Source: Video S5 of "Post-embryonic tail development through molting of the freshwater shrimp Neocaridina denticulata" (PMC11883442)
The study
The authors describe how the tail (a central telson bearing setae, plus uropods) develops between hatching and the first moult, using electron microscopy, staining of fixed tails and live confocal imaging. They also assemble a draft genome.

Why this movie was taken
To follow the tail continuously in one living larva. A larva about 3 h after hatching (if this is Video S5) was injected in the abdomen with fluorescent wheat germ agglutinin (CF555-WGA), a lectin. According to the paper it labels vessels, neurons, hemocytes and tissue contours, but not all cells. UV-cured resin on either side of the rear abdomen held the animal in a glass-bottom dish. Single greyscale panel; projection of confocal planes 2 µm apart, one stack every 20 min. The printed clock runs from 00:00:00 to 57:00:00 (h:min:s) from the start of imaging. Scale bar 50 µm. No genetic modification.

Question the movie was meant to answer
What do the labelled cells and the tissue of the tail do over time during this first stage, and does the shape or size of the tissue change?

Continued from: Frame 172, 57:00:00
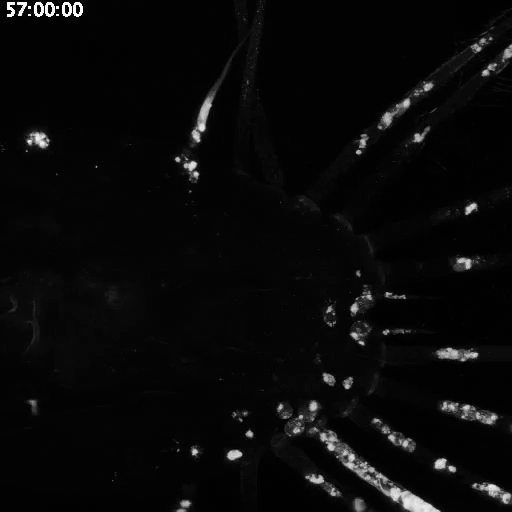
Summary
The newly hatched tail is living epidermis inside a rigid cuticle, bathed by open hemolymph. At 0 h, WGA-labelled cells, probably hemocytes, lie throughout the telson and in a few setae. They enter many setae within hours. Telson groups repeatedly gather and disperse, implying reversible adhesion and shifting flow, while setal populations turn over more slowly.

The epidermis parts from the cuticle in stages. A smooth, diffusely labelled rim between tissue and cuticle brightens from about 4 h to 11 h, while the fine branching network near the junction breaks into speckles. The speckled border then holds until about 17 h, retreats mostly between 17 and 40 h, and is nearly still from 46:40 to 56:00. From about 28 h, cells lie in the gap outside the tissue, and some of them still move.

Between 56:00 and 56:20 nearly all the tissue leaves while the cuticle stays, almost certainly the moult. Cells left behind swell, then shrink into granular remnants by 57:00. At 68:00, the end of the file, the remnants persist and no tissue has returned.

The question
The movie answers this partly. Labelled cells circulate in the telson, enter and leave setae, clump and separate. The tissue changes shape while the cuticle keeps its outline: the junction-side border retreats about 28 µm by 46:40, and flank structures move inward by up to about 25 µm on that side and roughly 10–17 µm on the other. Midline structures barely shift sideways, so the tissue converges rather than merely fading at its edge. It also draws back several micrometres toward the body, so no lengthening is visible before the moult. The paper's companion tracking of setal roots, which overlays this animal, narrows from about 275 to 185 µm at the telson base by 46:40. Growth of the uropods and new setae is not resolved: WGA misses many cells, projection hides depth, and the moulted tail leaves view.

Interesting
1. Cells lie between epidermis and old cuticle for about 28 h before being shed, and one probably enters a seta from that gap. Hemocytes may become stranded outside the withdrawing epidermis, or some may be other cells, even commensals. The second animal also leaves cells in its setae but few along the margin, so the marginal row may depend on the individual or the injection. Hemocyte markers, a membrane dye and unprojected stacks would test this.

2. The fine branching network near the junction becomes largely speckled by about 6–8 h, well before the main retraction, although lengthwise processes near the midline persist. Neurites or channels may be remodelled, or cells may internalise the WGA. The change is clear, its cause uncertain. Tubulin staining of timed, uninjected tails and an endocytic marker would separate these.

3. The rim label rises about fourfold by 11 h, fades slowly, drops by about a fifth in the last 40 min and vanishes with the moult. It probably marks fluid or matrix in the space under the old cuticle, with the late drop an early sign of shedding; a stain on the new epidermal surface would look similar. A second dye injected just before the moult, with chitin staining of fixed tails, would tell them apart.

